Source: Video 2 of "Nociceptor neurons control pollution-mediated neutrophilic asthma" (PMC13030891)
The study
The authors model pollution-exacerbated asthma in mice by sensitising them to ovalbumin (OVA) and then challenging the airways with OVA, alone or with fine particulate matter (FPM). They test what pain- and irritant-sensing neurons (nociceptors) do to lung inflammation by silencing or genetically removing them.

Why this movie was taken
To watch neutrophils in the lungs of living, anaesthetised, ventilated mice on day 17, one day after the last of three daily challenges. The first frame is labelled Nav1.8WT OVA+FPM (littermate control, nociceptors intact) and the last Nav1.8DTA OVA+FPM (Nav1.8-expressing nociceptors ablated with diphtheria toxin A), so the clips seem to run one after another; whether other conditions come between is not known. Neutrophils, labelled by intravenous anti-Ly6G Alexa Fluor 647, appear dark on a light background. Spinning-disk confocal, 20x objective, through an intercostal lung window; frames are maximum-intensity projections. Each recording lasts 20 min; the printed clock probably restarts with each clip. The last frame has a scale bar with no printed length (20 µm in the matching figure).

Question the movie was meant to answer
Does removing nociceptors change the number of neutrophils in the lung or how they move, and if so, how?

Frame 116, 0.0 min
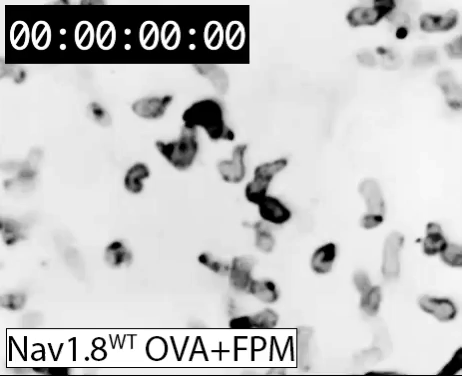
The neutrophils of a living, ventilated mouse lung are seen here through their surface Ly6G, while the vessels, air spaces and nociceptor fibres around them are unlabelled. Because the antibody was given intravenously, most of these cells are probably in or near the alveolar capillaries. From other work, these capillaries are often narrower than a neutrophil, so cells must deform to pass; even a healthy lung holds a marginated pool that pauses, crawls and re-enters the flow. Allergen and particulates add signals that can retain neutrophils or draw them into tissue. Vagal nociceptors sense irritants and release neuropeptides that can act on vessels and immune cells; ablating them tests whether that input shapes neutrophil number or movement.

With nociceptors intact, this OVA+FPM lung already holds several dozen neutrophils, some single and others touching in small chains and clusters. Many are elongated, bent or drawn into a narrow tip, fitting confinement in capillaries, active crawling, or both. Several concentrate Ly6G at one end, suggesting front–rear polarity, perhaps with antibody-bound Ly6G gathered at the rear. The densest mass near the centre may be several adherent or overlapping cells, since the projection flattens depth. One instant cannot tell crawling from arrested cells, nor show whether this number is raised.

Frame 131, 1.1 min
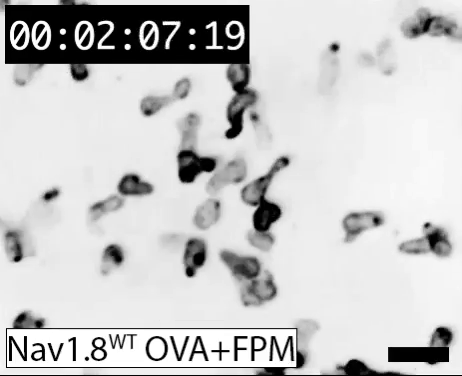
Over about two minutes on the printed clock, this nociceptor-intact lung retains some neutrophils while others come and go, the mix expected of a marginated pool exchanging with blood. The touching pair near the centre stays put while its cells reshape, so these neutrophils are held but not inert. Left of the dense mass, one neutrophil's small tip enlarges into a second lobe joined by a thin neck, as if its contents were being pushed through a constriction. That could be a capillary narrowing or the vessel wall, which is unlabelled.

The dense mass loosens and narrower bodies become distinguishable, supporting the earlier reading of several adherent or overlapping cells. A very large, dark mass and a long beaded profile appear at 25 seconds and are gone by 51 seconds. They are probably passing aggregates or fast cells, the beaded one perhaps a single cell smeared across the z-stack. Gains and losses appear roughly balanced, with no obvious net accumulation.

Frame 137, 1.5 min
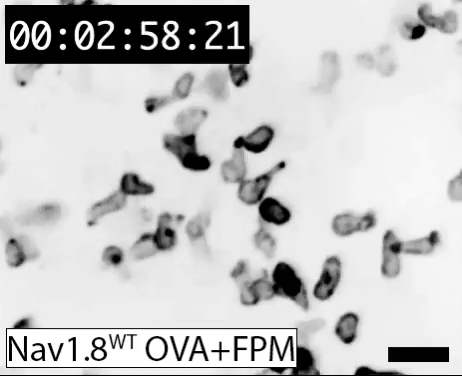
The nociceptor-intact lung keeps a set of held neutrophils that deform in place, while neighbours leave or arrive within 25 seconds. The two-lobed cell supports the earlier constriction reading: over 51 seconds its upper lobe grows while the lower shrinks to a small Ly6G-rich knob, so cell contents are passing through the neck. Because the knob is on the emptying side, it probably marks the rear. A central neutrophil fits the same polarity, its body staying nearly fixed while its tail thins to a Ly6G-rich tip. Such tails could be rears still anchored to endothelium, though squeezing alone could also shape them.

Below the centre, a speckled cell and a rounder one appear and remain, followed by a strongly labelled cell against a tapered neighbour. Meanwhile, several pale cells disappear, so turnover continues without clear accumulation. Arrivals could be blood-borne or from another depth. On the far side, two cells now form a T, perhaps at a capillary branch.

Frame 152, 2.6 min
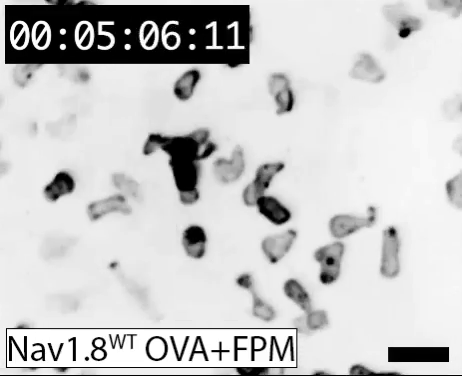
Neutrophils in this nociceptor-intact lung alternate between being held and leaving abruptly. The two-lobed cell completes its passage: its Ly6G-rich knob shrinks, then joins the upper body by 4:15, supporting a trailing rear. A newcomer below the dense cluster first carries label around its rim, then within 25 seconds has a Ly6G cap and sits a few micrometres away from the capped side. Capping is not migration, though: the remaining upright cell of the T keeps its cap without advancing.

The central cell with the tail corrects my earlier reading. Its tip stays put, but the tail side refills while the opposite lobe pales, so the tail was not a committed rear, unless a second cell overlaps it.

At 4:40 the dense cluster suddenly darkens, then lengthens over the speckled neighbour. That is too fast for slow crawling, so strongly labelled cells or an aggregate probably lodged from the blood. Other strongly labelled cells vanish between frames, probably released into flow, and overall number does not clearly rise.

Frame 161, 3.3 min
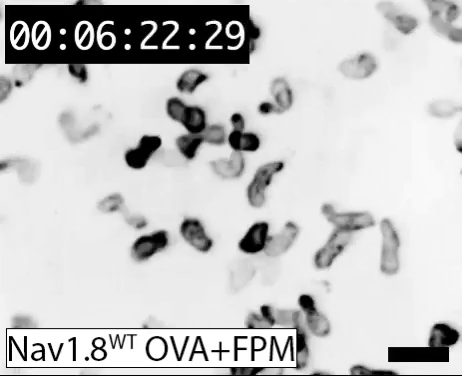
The dense cluster comes apart in this nociceptor-intact lung, which suggests a temporary hold-up of neutrophils rather than a stable aggregate. A second knot of several strongly labelled cells forms below it by 5:31 and compacts by 5:57. By 6:22 both have given way to separate or loosely touching neutrophils. Re-spacing over about 10 µm within 25 seconds is fast for crawling, so restored capillary flow probably helps, or some cells were replaced.

Slower movement resembles true crawling. Below the centre, the dumbbell-shaped cell's Ly6G-rich knob follows its body, advancing about 5 µm in each of two intervals (roughly 13 µm/min), then slows among newly arrived neighbours. Here the knob does behave as a rear.

Elsewhere it does not: the tailed cell at mid-right keeps its tip in place while its body fills the tail, and the upright cell beside it loses its cap without travelling. Ly6G caps are therefore reversible and do not reliably indicate direction.

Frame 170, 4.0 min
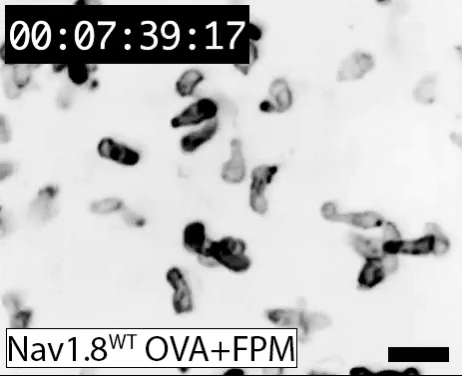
Capillary hold-ups in this nociceptor-intact lung keep clearing in one place and forming in another. The upper group thins out: a strongly labelled, two-lobed neutrophil is gone by 7:39, leaving two elongated cells side by side. The pale round neighbour below it then sends a narrow neck into the vacated space, as if a blocked lumen had reopened, though the vessel itself is unlabelled.

Over the same 25 seconds, strongly labelled cells crowd around held neutrophils below the centre and beside the former T. That is too abrupt for crawling alone; they were probably carried in by blood and caught on cells already narrowing the path. A group seen to the right of the centre only at 7:14 may have supplied some of them.

Left of the upper group, one neutrophil elongates, shifting about 5 µm, then 2 µm, then stopping, consistent with crawling into arrest. The central tailed cell and the knobbed cell above it stay put, the former gathering Ly6G patches toward its tail. Local crowding changes, but overall number does not clearly rise.

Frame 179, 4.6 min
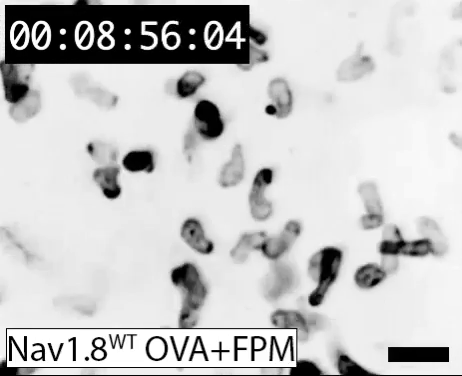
Crawling in this nociceptor-intact lung can turn back on itself. The neutrophil left of the upper group, which I described as crawling into arrest, reverses: it returns about 3 µm toward the group in each of two intervals, then 1 µm. The end it had sent out draws in about 8 µm while the opposite, Ly6G-rich end advances only about 5 µm, so this resembles a withdrawn protrusion more than sustained travel. Its Ly6G-rich end trailed on the way out and leads on the way back, again showing that the label does not reliably mark the rear.

The central tailed cell gathers its scattered Ly6G patches into one compact cap at the tail. The tip draws back and the opposite lobe extends by only 1–2 µm over 77 seconds, fitting cortical flow in a nearly arrested cell, perhaps the start of slow migration.

Below it, most of the strongly labelled crowd disappears within 25 seconds, leaving a held neutrophil, so those arrivals were probably swept on by blood. The former dumbbell gains a broad neighbour that stays, probably a lodged cell. Other arrivals come and go, without clear net accumulation.

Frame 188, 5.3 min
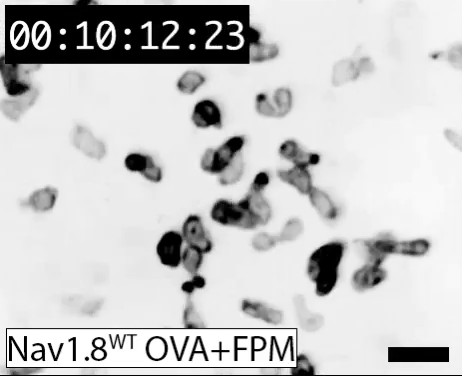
Neutrophils in this nociceptor-intact lung keep polarising without travelling far. The central tailed cell pinches its Ly6G cap into a round knob on a narrow neck, yet knob and body shift only 1–2 µm in 77 seconds. This weakens my suggestion that it was starting to migrate. Left of the upper group, a strongly labelled cell holds its Ly6G-rich end in place while a paler lobe extends from the other, as protrusion opposite a cap would look. The knobbed cell above and right of centre does the reverse: its knob side swells into a second lobe, again showing that Ly6G-rich ends need not be rears.

A neutrophil lodges against the tailed cell by 9:21 and stays, reshaping. Right of it, two more appear by 9:47; the rod-shaped profile then looks waisted, through constriction or overlap with another cell. Below the centre, cells line up end to end, probably within one capillary. Other cells disappear, so local crowding rises without clear net accumulation.

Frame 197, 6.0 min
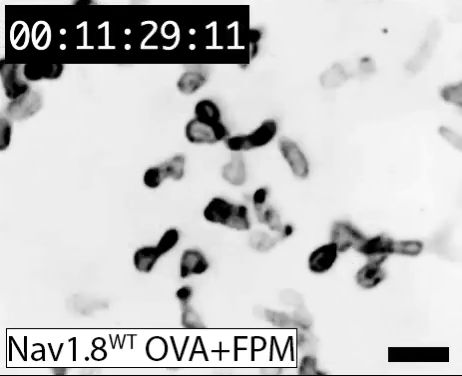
Several held neutrophils in this nociceptor-intact lung now begin to move, with their Ly6G-rich ends trailing. The central tailed cell's knob follows its body about 5–6 µm in 77 seconds, roughly half of it in the last 25, reviving the slow-migration reading I had weakened. The cell left of the upper group shifts its cap about 7 µm by 10:38, then pauses while its paler lobe reaches toward that group.

Below centre, the pale dumbbell-shaped cell gathers Ly6G on one lobe, which shrinks to a knob while the other stays put. This resembles contractile rear formation with cortical flow: polarity comes first, with little travel so far. Farther left, a strongly labelled neutrophil draws out into two lobes; the upper then narrows as the lower swells, fitting passage through a constriction.

Turnover continues: the adjoining cells right of centre are replaced by one elongated cell, and the end-to-end row loses members. The large strongly labelled mass at mid-right gives way to a single teardrop-shaped cell, so it too was probably a temporary hold-up. Overall number does not clearly rise.

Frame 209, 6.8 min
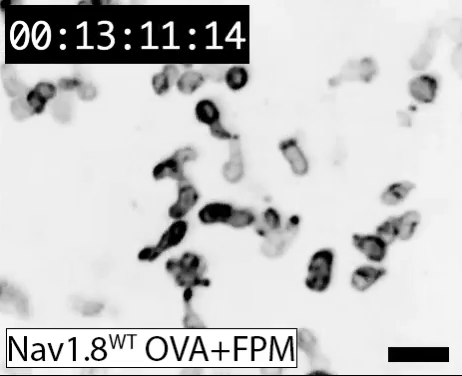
Held neutrophils in this nociceptor-intact lung can reverse, and caps again form without travel. The strongly labelled two-lobed cell keeps a swollen lower lobe until 12:45. By 13:11 its upper lobe has swollen, the lower has narrowed, and the cell sits about 6 µm back up. My reading of a downward passage through a constriction was therefore premature, unless another cell replaced it; shifting capillary flow or repolarisation could explain the reversal.

The cell left of the upper group anchors its Ly6G cap until 12:45, then brings it forward about 5 µm, fitting stop-and-go crawling. The rod-shaped cell gathers a cap without moving, and the knob below the centre also stays put. The central tailed cell shortens because its Ly6G knob catches up, advancing about 8 µm in small steps until the cell is nearly round, with little travel at the opposite end. That is what retraction of a contractile rear would look like.

The upper group loses two neutrophils by 12:20, probably to flow. New cells lodge below the centre and at mid-right, so turnover continues without clear net accumulation.

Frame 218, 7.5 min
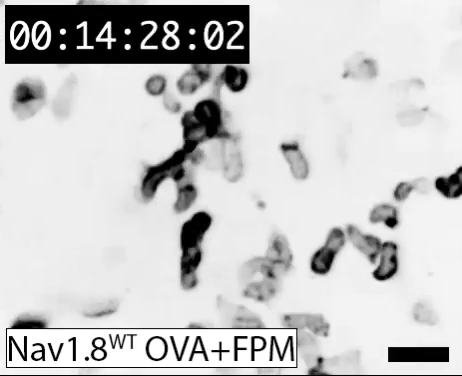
The neutrophils below the centre of this nociceptor-intact lung crowd, then regroup. The strongly labelled two-lobed cell meets others by 13:37, a compact mass forms lower down by 14:02, and by 14:28 an end-to-end column stands there, probably cells queuing in one capillary. Between 14:02 and 14:28 another dense strand of roughly 30 µm appears, joining the upper group to cells at lower left. That is too fast for crawling, so blood flow probably delivered a train of cells, or one smeared during the z-stack.

Slower cells do crawl. The knob below the centre, static before, now follows its body about 4–5 µm per 25 seconds until the label hides it, so here polarity preceded travel, as suspected. At mid-right, a held neutrophil elongates, then advances about 4 µm with its Ly6G-rich lobe trailing. The rod-shaped cell tightens its cap into a narrow band yet barely moves.

Pale cells gather right of centre and a dense group lodges at the far-right edge, while others disappear. Crowding rises locally, but sustained accumulation is not yet clear.

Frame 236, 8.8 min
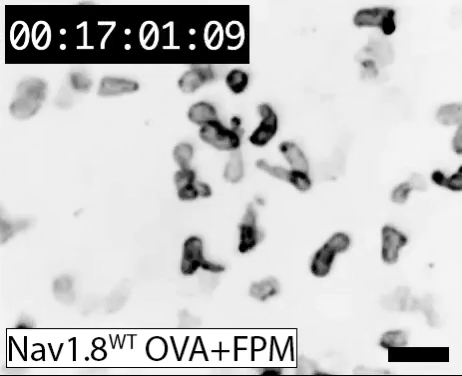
Hold-ups in this nociceptor-intact lung mostly clear. The 30 µm strand is gone by 14:53, so it was in transit or smeared rather than lodged. The column below the centre compacts into a triangular mass by 15:19, then breaks into separate cells by 16:35. The upper cluster holds until 16:35, then within 25 seconds becomes spaced neutrophils, too abrupt for crawling alone; restored flow probably helped.

Left of that cluster, a round neutrophil joined to it by a thin tail strains back and forth before breaking free. It shifts about 6 µm away by 15:44, springs back about 5 µm by 16:10, moves off again, and by 17:01 is free, going about 7 µm in the last interval with the tail reduced to a short Ly6G-rich tip. Recoil suggests an elastic tether, probably an anchored rear that finally lets go, although changing flow in a narrow capillary could also push it both ways.

The rod-shaped cell condenses its cap from a band into a spot but stays put. A newcomer lodges against its uncapped end by 15:19, extends a pale process of about 10 µm by 15:44, then stalls. The advancing mid-right cell also stops. Turnover continues, without net accumulation.

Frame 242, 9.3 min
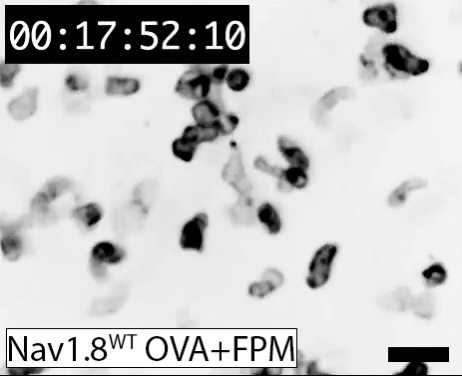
Capillary hold-ups re-form quickly in this nociceptor-intact lung. The upper group loses two strongly labelled neutrophils by 17:26, then becomes a chain of touching cells by 17:52, so its clearing was brief. Below it, a blurred column of cells is present only at 17:26, leaving one compact, strongly labelled neutrophil; these cells were probably passing in blood. New cells also appear across the sparse left side, while others vanish on the right, so distribution shifts without clear net accumulation.

Held cells change more slowly. The pale teardrop-shaped neutrophil below the upper group gathers Ly6G into a spot at its tip, which follows by about 2 µm as the body lengthens away from it, fitting a forming rear. A pale lobe beyond a narrow neck could be its front squeezing onward, or a second cell. Lower down, a speckled cell stays anchored while a pale lobe grows from it, probably protrusion or squeezing. The rod-shaped cell abruptly darkens, probably because another cell overlaps it; the stalled process beside it barely changes.

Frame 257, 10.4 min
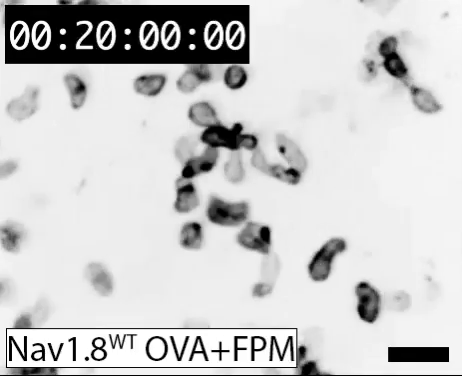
Neutrophils end this nociceptor-intact recording somewhat fewer than they began, roughly 30 against about 40, with a low near 18:43 and a partial refill afterwards. Turnover around held cells continues, and nothing has accumulated over 20 minutes. The upper group compacts into a strongly labelled mass by 18:43, then stretches sideways and by 20:00 has a small lobe beyond a narrow waist, probably squeezing along a capillary. Below it, a cluster disperses by 19:08 and different cells form a file by 19:34, too fast for crawling alone, so blood probably delivered them. The left-side arrivals mostly leave.

The teardrop-shaped cell keeps its tip in place but does not travel, and the lobe beyond its neck separates by 18:17, so that lobe was probably a second cell. The rod-shaped cell pales again by 19:34, supporting the overlap reading.

At upper right, a pale lobe moves about 4 µm, then 2 µm, then nearly stops, on a thinning neck from a strongly labelled body. This could be protrusion, squeezing, or two tethered cells.

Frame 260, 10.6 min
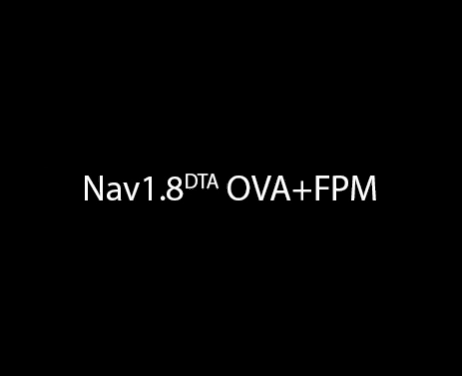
No neutrophils are visible at this moment: the recording of the nociceptor-intact lung has ended, and a title card introduces Nav1.8DTA OVA+FPM. No other condition comes in between, so this is a direct comparison under the same allergen and particulate challenge.

In the next mouse, diphtheria toxin A has killed Nav1.8-lineage neurons, including many vagal and spinal nociceptors, so the lung should lose much of its neuropeptide input. The direction of effect is not obvious beforehand. In other work, ablating nociceptors prevented the rise of airway neutrophils after house dust mite challenge (PMC8783686), yet in bacterial lung infection nociceptors restrain neutrophil responses (reviewed in PMC11772308).

The intact lung sets the baseline: roughly 30 to 40 neutrophils, slipping slightly over 20 minutes, with brief capillary hold-ups, stop-and-go crawling and rapid exchange. Fewer cells from the outset would suggest altered earlier recruitment or retention; changed dwell or crawling would suggest altered adhesion or motility. One field per genotype cannot exclude differences in perfusion, depth or labelling.

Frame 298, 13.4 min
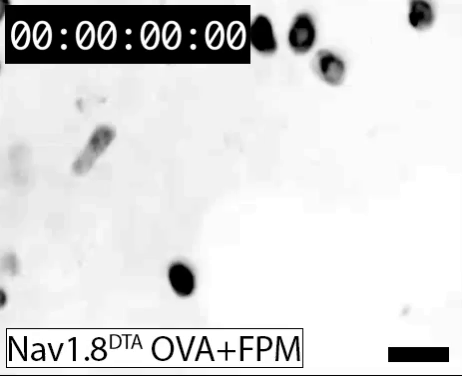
The nociceptor-ablated lung starts its recording with far fewer neutrophils: about ten, including pale and edge-cut cells, against about 40 at the start in the intact lung. Because the difference is there at time zero, it probably arose before imaging, through less recruitment, less retention or faster clearance after the challenges. One guess is that nociceptor peptides normally promote chemokine release or endothelial adhesiveness. The large cell-free region could instead be air space, poorly perfused or out of focus. The picture is also clipped to blank there, unlike in the intact recording, so very pale neutrophils could be hidden; one field and one instant cannot settle it.

The remaining neutrophils are mostly separate and oval, with no dense cluster or file. Fewer cells would mean fewer capillary hold-ups, while the compact shapes fit resting or arrested cells more than active crawling. One pale neutrophil is a rod about 18 by 6 µm, if the bar is 20 µm, as expected of confinement in a capillary. Its Ly6G is richer at one end, but in the intact lung such polarity did not predict movement.

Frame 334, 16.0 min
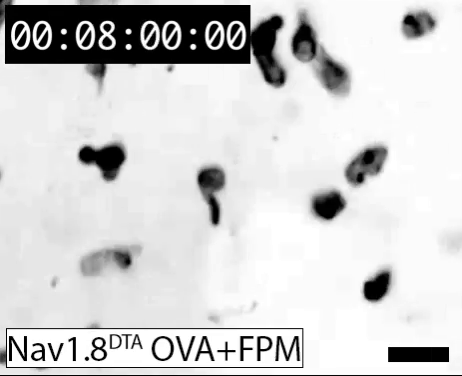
With nociceptors ablated, the lung still catches, holds and releases neutrophils, and more are now present: about 15 by 8:00, with labelled area about double that at the start, though still well below the intact lung. Three cells lie in or beside the formerly cell-free area on the right, weakening the air-space or unperfused reading, at least there.

A small hold-up forms next to the upper neutrophils by 1:20, grows to several cells by 2:40, then separates. One cell stays end to end with the strongly labelled neutrophil, probably in one capillary. The neighbour draws out a fixed tip without travelling, so I judged these cells too inert from their compact starting shapes. On the left, a strongly labelled pair appears at 6:00 and stays in the area.

The rod-shaped cell leaves within 40 seconds. The lower oval cell moves in bursts, 5–6 µm in each of two intervals by 2:00, then rests, ending about 9 µm away before disappearing, consistent with stop-and-go crawling. At the centre, a neutrophil ends with a Ly6G-rich tail about 10 µm long, through rear formation or squeezing. Retention and deformation therefore persist; the clearest difference remains number, but it is narrowing.

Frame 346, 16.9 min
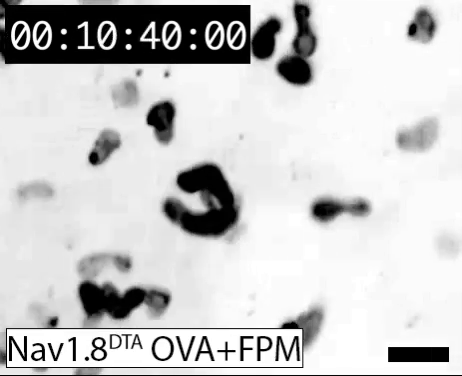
Neutrophils now accumulate in the nociceptor-ablated lung, rising from about 15 to just over 20 by 10:40. That is still fewer profiles than in the intact lung, but the area they label already matches it, partly because the profiles here are broader and crowded into groups. The tailed neutrophil keeps its tail anchored while strongly labelled cells catch beside its body by 8:40. That group grows stepwise and by 10:40 curves around the tailed cell's position, probably several cells filling capillaries around a held one, although the vessels are unlabelled. A second chain lodges at lower left from 10:00. Hold-ups therefore do not require Nav1.8 nociceptors, and the sparse, mostly single cells I described at time zero were partly a momentary state.

Individual cells behave as in the intact lung. Right of the centre, one keeps its Ly6G-rich body in place while a lobe extends into a dumbbell about 20 µm long, through protrusion or squeezing. Left of the growing group, a newly held cell condenses Ly6G into a knob without travelling. Nearby cells vanish within 40 seconds, so exchange with blood continues.

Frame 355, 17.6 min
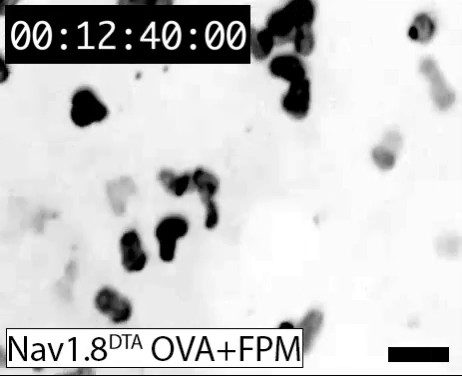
The central hold-up breaks up in this nociceptor-ablated lung, much as hold-ups did in the intact one. By 11:20 paler cells show along its upper side while a strongly labelled crescent remains below. By 12:00 the crescent is gone, leaving a two-lobed neutrophil beside one with a Ly6G-rich tail, probably the original tailed cell. Loss within 40 seconds favours release into flow over crawling, and supports my reading of cells caught around a held neutrophil.

The lower-left chain also thins, while the upper group grows and a strongly labelled mass lodges at upper left by 12:00. The local rise I noted has therefore levelled off near 20 cells, with turnover balanced for now.

The dumbbell-shaped cell is replaced by a streak of over 20 µm at 11:20, gone by 12:00; it may have detached, or another cell passed. The knobbed neutrophil shifts about 3 µm knob-first, then loosens its knob before disappearing, so here too Ly6G does not mark the rear.

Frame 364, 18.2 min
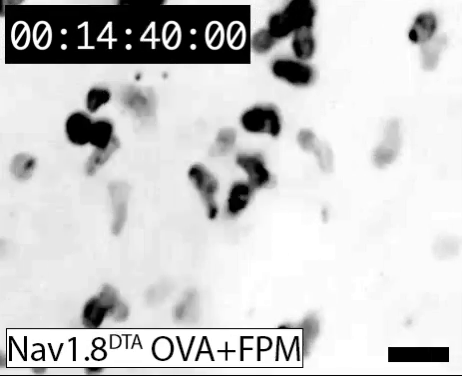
Sustained crawling is now clearer in this nociceptor-ablated lung. The lower lobe beneath the upper group separates by 13:20, so it was a second neutrophil, and then moves away in successive steps of about 5–6 µm per 40 s (roughly 8 µm/min), if it is the same cell throughout. Near the right edge, a pale neutrophil shortens as it advances about 9 µm toward the held, knobbed cell, reaching it by 14:00. Nav1.8 nociceptors are therefore probably not essential for motility.

The central tailed neutrophil keeps its tip nearly fixed while its partner leaves and two strongly labelled cells appear to its right by 14:40. Below it, two cells give way to one long, streaked profile at 13:20 that is gone by 14:00, as expected of release into flow. The upper-left mass resolves into three bodies, through separation or new arrivals. Several neutrophils arrive at 14:40, bringing the count to about 25, so the levelling near 20 may have been brief. That is still fewer than the 30 to 40 in the intact lung, although the labelled area is now about equal.

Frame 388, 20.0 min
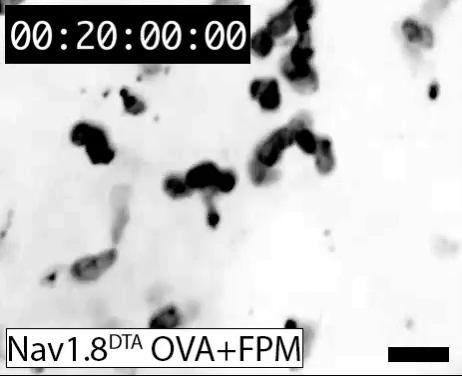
The nociceptor-ablated lung ends with roughly 25 neutrophils, between two and three times the starting number, and a labelled area about three times the initial one and equal to the intact lung's. The central tailed cell keeps its tip within about 2 µm for the last four minutes while condensing Ly6G into a knob on a narrow neck. A strongly labelled neighbour lies against its body at 16:00 and 16:40, pales by 17:20, is gone by 18:00 and is replaced by several by 20:00, probably at a capillary branch. Beside it, an arch of several cells appears only between 19:20 and 20:00, too abrupt for crawling alone, perhaps outlining a capillary loop.

The crawler beneath the upper group creeps, shifts about 7 µm sideways in one interval, then jumps about 9 µm back (roughly 3–14 µm/min), if it is one cell, so its earlier direction was not sustained. Thin beaded strands at 16:00 soon vanish, probably stretched or smeared fast cells.

Across these two fields, nociceptor loss accompanies fewer neutrophils at the outset, but the difference shrinks during imaging while arrest, crawling and turnover persist. That hints at altered earlier recruitment or retention more than a motility defect, but replicate mice and tracking are needed.

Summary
Intravenously labelled neutrophils, probably mostly in alveolar capillaries, are carried in by blood, caught, reshaped and released. In the nociceptor-intact lung (0.0–10.4 min; 20 min on its clock), about 40 are present at the start and roughly 30 at the end. Some stay for minutes, polarise and crawl intermittently, at best about 10–13 µm/min if the bar is 20 µm. Others appear or vanish within 25 seconds, too abruptly for crawling. Hold-ups form and clear repeatedly, with a long strand and column at 7.5 min and dispersal by 8.8 min, without net accumulation.

After a title card, the nociceptor-ablated lung starts with about ten mostly separate, oval neutrophils (13.4 min). The number rises to about 15 at 16.0 min, just over 20 at 16.9 min and about 25 at 18.2 min, where it ends (20.0 min). Labelled area rises about threefold and matches the intact lung by 16.9 min, partly because profiles are broader and crowded. Arrest, tail formation, crawling (about 3–14 µm/min) and clustering all occur here too.

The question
The movie answers this partly. Nociceptor ablation accompanies fewer neutrophils, but plainly only early in the recording (compare 0.0 with 13.4 min), which points to events before imaging: less recruitment, less retention or faster clearance. By the end, counts are about 25 against 30 and labelled area is equal (10.4 versus 20.0 min), so the two fields do not show a stable difference. At time zero the ablated picture is also clipped to blank over about a quarter of the field, which may hide pale cells.

For movement, no clear difference emerges. Neutrophils crawl, stop and form hold-ups in both lungs (3.3, 7.5, 18.2 and 20.0 min), with overlapping rough speeds. Over about 80 seconds, labelled cells keep the same share of their positions (about 46%, corrected for chance) in both lungs, once one long-lived upper group in the ablated lung is set aside; with it the share is 56%. A modest change in speed or dwell could still be missed, because identity is often uncertain and the steps are coarser in the ablated lung. One field per genotype cannot exclude differences in perfusion, depth or labelling.

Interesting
1. Ly6G caps form and dissolve without reliably marking the rear: some trail a crawling cell (3.3, 7.5 min) or catch up as it rounds (6.8 min), others sit on arrested or leading ends (4.6 min). They may report cortical flow, or antibody cross-linking. I am confident of the pattern, not the cause. Compare Fab fragments or a genetic neutrophil reporter, with a myosin II inhibitor.

2. Held neutrophils seem to catch later arrivals, seeding hold-ups that often clear within tens of seconds (4.0, 16.9, 17.6 min). In other work, rows of neutrophils retained in lung capillaries reduce capillary flow after kidney injury (PMC12077900), and lung clusters enlarge as circulating neutrophils stop (PMC8089477). Here hold-ups do not require Nav1.8 neurons. I am moderately sure. Label plasma and endothelium, track red-cell speed, and test integrin blockade.

3. Neutrophils more than double during imaging in the nociceptor-ablated lung, while the intact lung slips slightly. Ablation might leave unfilled capacity to retain cells, or the window itself might recruit them. A cell held throughout does not keep darkening, which argues weakly against slow antibody staining. I am fairly sure of the rise, unsure of its meaning. Image several fields from window placement onward, including unchallenged mice of both genotypes, with blood neutrophil counts.

